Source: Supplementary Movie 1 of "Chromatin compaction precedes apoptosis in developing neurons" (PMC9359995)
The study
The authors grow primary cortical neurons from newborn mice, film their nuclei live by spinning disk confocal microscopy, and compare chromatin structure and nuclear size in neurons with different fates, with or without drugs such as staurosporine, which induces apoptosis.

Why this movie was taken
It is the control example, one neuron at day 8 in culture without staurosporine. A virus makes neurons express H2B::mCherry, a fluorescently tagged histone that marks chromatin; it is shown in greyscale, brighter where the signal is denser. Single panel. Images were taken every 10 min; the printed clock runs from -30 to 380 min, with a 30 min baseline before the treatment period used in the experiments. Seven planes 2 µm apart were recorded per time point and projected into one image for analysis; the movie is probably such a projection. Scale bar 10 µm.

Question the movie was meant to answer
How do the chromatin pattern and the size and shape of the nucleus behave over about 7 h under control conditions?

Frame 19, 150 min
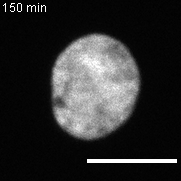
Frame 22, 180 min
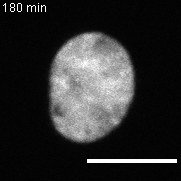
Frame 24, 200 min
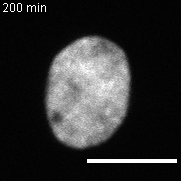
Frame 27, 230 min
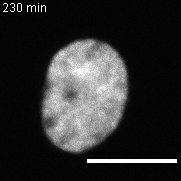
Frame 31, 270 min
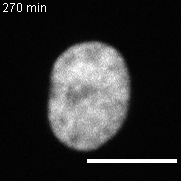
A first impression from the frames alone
A cultured cortical neuron rotates its nuclear contents in intermittent, reversing bursts that become larger late in the movie. Seen: landmarks at separate sites turn together about 20 degrees clockwise at 130-150 min, partly back by 180 min, about 10 degrees clockwise and back at 210-230 min, then about 40 degrees clockwise, mostly at 330-350 min. Quieter stretches lie between, and earlier movement is a slow creep. Known: nuclei rotate in migrating neurons and other cells, driven by microtubule motors through envelope linkers. Inference: opposing motor teams may engage stochastically, giving a tug-of-war with pauses and reversals. The background treats pattern change as chromatin reorganisation, so this turning could be mistaken for it. Alternatives are a drifting soma, tilt, or a cumulative effect of light exposure, since the largest turn comes late.

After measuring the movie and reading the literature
A cultured neuron's nucleus turns in bursts
In one healthy cultured mouse neuron, the chromatin pattern turned in 8 of 41 ten-minute steps, in both directions and more than the nuclear outline; rotating chromatin in such neurons had already been reported, and the cause was not tested here.

What is missing comes first. Only projections of one healthy cell are available, so 3D registration, a soma or envelope label, faster sampling, motor inhibition and a lower light dose could not be tested. What follows concerns the movement, not its cause.

In this control neuron the nucleus keeps roughly its place and shape for seven hours, but its chromatin pattern changes orientation. I matched histone texture between successive frames, allowing shift and rotation. The method recovered 9 of 9 artificial turns, and mirror images gave the chance level.

The pattern turns clearly in 8 of 41 steps: clockwise by 10 and 8 degrees at 130-150 min, back by 9 at 170-180, clockwise by 10 at 210-220, back by 7, then clockwise by 19, 17 and 8 at 330-360. All four quadrants turn the same way in 8 of 8 steps, and the contour moves only 1-3 degrees in 7 of 8. Drift of the whole field or cell does not explain that. The best reading is rotation of the nucleus, or at least its chromatin, as an approximately rigid body.

Several measurements limit it. Quadrants differ by 8-11 degrees in 4 of 8 steps. One rotation removes 47-68% of the pattern change in 7 steps but about 29% in the other. Matches are poor at 270 and 310 min, and direct matching fails across longer gaps. Tilt or internal change therefore probably contributes.

Among four other movies, Movie 5 shows the same behaviour in 8 of 24 steps. Movie 4 turns in 10 of 21, but in 5 of these the outline turns similarly or more. Movie 3 has 3 small turns of 25, and Movie 2 none of 23. All four cells die later. Growth of turns late in the recording repeats in none of them; it rests on one episode in one cell.

The tug-of-war explanation is untested. In migrating granule neurons, rotation falls without Nesprin-2, which recruits kinesin-1 and dynein, and a review describes transient motor pulls that turn the nucleus. Actomyosin is not excluded.

The paper measures area and edges, which should depend little on orientation; in my proxy, turn size and edge change were barely related (r = 0.10).

The source paper's text and Figs 1 and 2 do not report rotation; Figs 3-7 were not viewed. An earlier study of similarly labelled cortical neurons had already reported rotational chromatin movements in many cells and rigid-body motion. What remains new is a time course of reversing bursts in one healthy cell, a modest detail.

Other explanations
1. Whole soma or nucleus turning, or rotation added by the authors' hyperstackreg alignment. For: outline turns about 12 deg late. Against: at the bursts contents move 7-19 deg and the outline 1-8. About 5%.
2. Tilt or focus change as main cause. For: poor matches at 270 and 310 min, vanishing pocket, quadrant spread. Against: good in-plane matches at bursts. About 10% as main cause; about 60% as a contributor.
3. Independent chromatin flow. For: residual 1-r of 0.14-0.29 and quadrant spread of 8-11 deg in 4 of 8. Against: same direction in 8 of 8. About 10%.
4. Chromatin shearing inside a fixed envelope. The envelope is unlabelled, so this is not testable; it is a form of the best reading, about one chance in ten.
5. Light accumulation making turns larger. For: largest turn is late in this cell. Against: Movies 4 and 5 have large turns early. About 10%, not exclusive with the others. Not tested directly.
6. Noise or registration error as the whole explanation: rejected by both controls.

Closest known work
PMC8099114 (opened), the nearest: an earlier study with H2B::mCherry primary cortical neurons and photolabelled H2B. It states 'In cultured cells, brain slices as well as in vivo, we observed rotational movements of the chromatin in many cells' and that chromatin 'can move entirely as a rigid body without changing its internal architecture'. Same: phenomenon, cell type, rigid reading. Left as new: a 10-min time course with pauses and reversals, and comparison with the outline, in one healthy cell.
PMC11310688 (opened): rotation over 10 deg counted in cerebellar granule cells, decreased without Nesprin-2; cites kinesin-1 as generating rotation. Differs: migrating granule cells.
PMC7080992 (opened): review; frequent nuclear rotation in migrating granule cells, attributed to transient kinesin and dynein forces at points on the envelope.
From memory only, not found by search: older work on rotation in cultured sensory-neuron nuclei and in fibroblasts. Leads, not tests.

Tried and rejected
Noise and registration error as the whole explanation (synthetic and mirror controls). Soma or outline turning as sole cause. Late growth as a general rule (0 of 4 other movies). The idea that turning corrupts the authors' compaction measure: in my Sobel proxy, in this one movie, turn size and edge change are barely related (r = 0.10); the authors' own pipeline was not run. One run failed for a software reason and was repeated as a check. Searches without relevant papers; a check gave nothing closer.

